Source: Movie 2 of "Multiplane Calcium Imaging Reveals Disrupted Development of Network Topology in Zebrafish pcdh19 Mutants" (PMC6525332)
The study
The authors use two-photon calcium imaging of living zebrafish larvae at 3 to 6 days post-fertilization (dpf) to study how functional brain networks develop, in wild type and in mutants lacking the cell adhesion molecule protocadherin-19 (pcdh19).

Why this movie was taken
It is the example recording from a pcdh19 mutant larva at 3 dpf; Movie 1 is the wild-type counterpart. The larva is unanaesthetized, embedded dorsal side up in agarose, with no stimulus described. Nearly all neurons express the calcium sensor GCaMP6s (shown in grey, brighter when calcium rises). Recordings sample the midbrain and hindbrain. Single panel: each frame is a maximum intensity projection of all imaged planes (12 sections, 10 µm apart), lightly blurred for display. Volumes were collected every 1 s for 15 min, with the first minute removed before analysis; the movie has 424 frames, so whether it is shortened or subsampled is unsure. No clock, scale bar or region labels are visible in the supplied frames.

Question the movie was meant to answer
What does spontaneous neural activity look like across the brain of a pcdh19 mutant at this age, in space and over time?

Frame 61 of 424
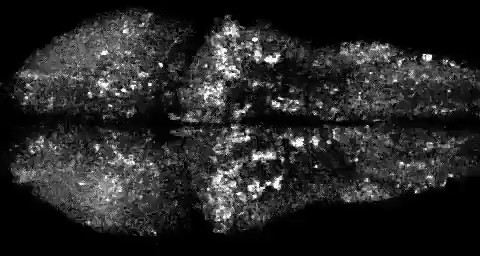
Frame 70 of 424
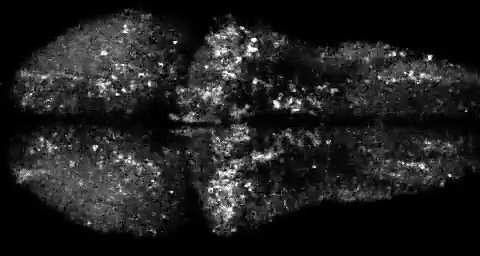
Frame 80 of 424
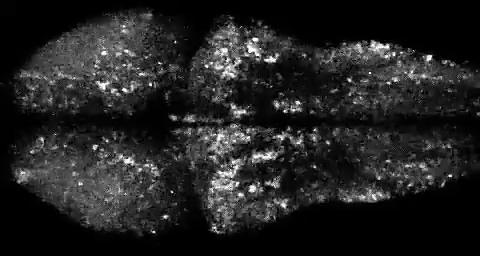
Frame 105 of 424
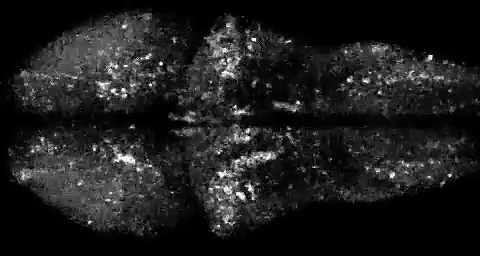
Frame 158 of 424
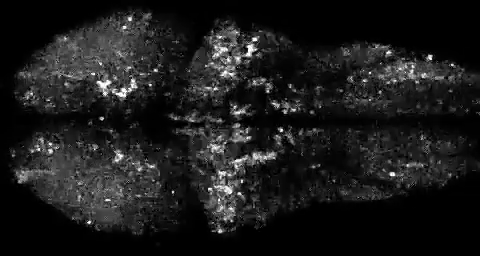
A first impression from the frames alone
A second, slower left-right switch runs just in front of the faster one and could be a moving heading-like signal. A well-bounded medial domain behind the midbrain-hindbrain boundary fills with signal on the side opposite the row at frames 61, 133, 181-182, 232-242, 327 and 387-389. It is dim there, with the row's side brighter, at 121, 203-218, 264-266 and 363. It does not follow the adjacent alternator: the row is bright at 121 with its own cerebellar side lit, and at 327 and 389 with the opposite side lit. Two neighbouring oppositions with different schedules are not predicted by one shared drive. Established background: in older larvae, an anterior hindbrain network holds heading as an activity bump that moves through a ring of inhibitory cells. Inference: this slow switch could be an early or drifting version, seen as left-right because the projection merges depths. Simple crossed inhibition between cerebellar precursors or brainstem cells is an equally good reading.

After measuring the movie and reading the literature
Two separate left-right rhythms in a young hindbrain
In one mutant 3-day-old zebrafish, and more weakly in one normal one, a patch at the front of the hindbrain swaps activity between left and right on a schedule that the faster alternator just behind it does not predict; in the mutant it looks like a two-sided switch and not a rotating compass.

What these movies cannot test comes first: which cells these are, how deep they lie, whether they relate to eye or tail movement, and whether crossed inhibition causes the switching.

What is seen: just behind the midbrain-hindbrain boundary, two broad patches either side of the midline take turns being active. In the mutant they are strongly opposed (r=-0.87; none of 5000 surrogates as low), in both halves and for all 200 shifted boxes. Image shift and global brightness do not explain it. The first reader's side is right at 14 of 14 frames tested. The claim that it is opposite the row behind fails at 181 and 242, because the row switches too.

The row behind, probably the turning region of rhombomeres 2-3 (inference), alternates faster: mean period 23 frames against 46, in 3 of 3 thirds. The schedules are nearly unrelated: 5 of 19 front switches coincide with a row switch (chance 7.2), and lagged prediction fails (R2 at most -0.01) although the same method recovers a planted copy (0.84).

The wild-type movie has the same opposed pair (r=-0.63), also not linearly predicted by its row. It is weaker, fades in the second half, and is only modestly slower than its row, 21 against 18.5 frames in the last third. So opposition and unlocking hold in 2 of 2 larvae; a clearly slower rhythm in 1 of 2. Any effect of the mutation is untested.

The heading idea is disfavoured, not excluded. In the mutant, 7 of 268 coherent blocks lie near intermediate phase, against 53% in a simulated ring, and one component dominates, whereas the known heading ring needs two. A circular integral of the row does not fit the mutant (p=0.80). It does fit the wild type better than chance (p=0.02, uncorrected), which counts against my reading, as do wild type's less clean grouping (14 of 178) and a small reproducible phase gradient in the mutant.

Best explanation (about 60%): a two-sided rhombomere 1 population, probably the gaze cells known below the cerebellum, identified by position only. The nearest paper, Wolf 2017, counts such cells within a single hindbrain oscillator with a period near 20 s. What is left as new is the unlocked schedule at 3 dpf.

All nine source figures were viewed, and the text was searched; none reports left-right switching. Frame time is probably about 2 s (inferred from figure axes). Unprojected planes with eye and tail tracking from 3 to 6 dpf would decide.

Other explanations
1. Moving heading-like bump (r1-pi ring): about 12%. For: same rhombomere, antiphase partners, and the wild-type circular-integral fit (p=0.02, one of two larvae, uncorrected). Against: mutant fit p=0.80; 7 of 268 blocks near quadrature; PC2 0.06 where Petrucco's first two PCs hold >80%. A small reproducible phase gradient exists (SD 12-18 degrees, split-half r 0.61-0.69). Cytosolic sensor and projection could hide a small GABAergic ring.
2. Cerebellar plate or precursor activity under crossed drive: about 15%. For: overlaps the medial cerebellum in projection; Dunn 2016 saw weak flipped-side cerebellar tuning. Against: much of the lateral cerebellum does not join (a check map). Depth needed to decide.
3. Fixed-delay echo of the rh2-3 alternator: about 8%. Against: failed prediction with passing controls; 5 of 19 coincident switches. For: weak lagged relation (-0.38, p=0.10) and, in wild type, 14 of 24 coincident switches (chance 11.6, p=0.20). Weak or nonlinear coupling stays possible.
4. Motion, focus, bleaching or codec artefact: under 3%.
5. Mutant defect: opposition is in wild type too, so not its cause. Whether mutation makes it stronger, slower or more regular cannot be told from one fish each.

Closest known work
PMC5608914 (Wolf 2017, opened), nearest: two rh1 clusters ventral to the cerebellum, contraversive-gaze tuned, counted within the self-oscillating HBO (about 20 s, eyes fixed). Same: bilateral opposed rh1 clusters in front of rh2-3 stripes. What is left as new: at 3 dpf the front pair is not predicted by the rh2-3 alternator, and in the mutant larva is about twice as slow.
PMC8260785 (Ramirez & Aksay 2021, opened): contraversive tonic and burst-tonic cells in rh1 below the cerebellum, sign reversal from rh1 to rh2. No separate slow switch in passages read.
PMC10166860 (Petrucco 2023, opened): r1 GABAergic ring at 6-9 dpf. Same place and antiphase partners; continuous phases there, mainly two groups here.
PMC4841782 (Dunn 2016, opened): ARTR in rh2-3, the likely match for the fast row.
Ahrens 2013 is cited in these but was not opened.

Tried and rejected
Full rotating ring in the mutant (quadrature, PCA, simulated ring and two-group controls). Circular integral of the row: rejected in the mutant (p=0.80), not rejected in wild type (p=0.02). Fixed linear delay from the row, with positive controls: rejected in both. Strict 'opposite the row': fails at 181 and 242. Image shift, global brightness, duplicate frames, box placement: rejected. Strict periodicity: rebound only about 0.1. Full distant-partner pattern in wild type: only 3 of 6 boxes repeat.

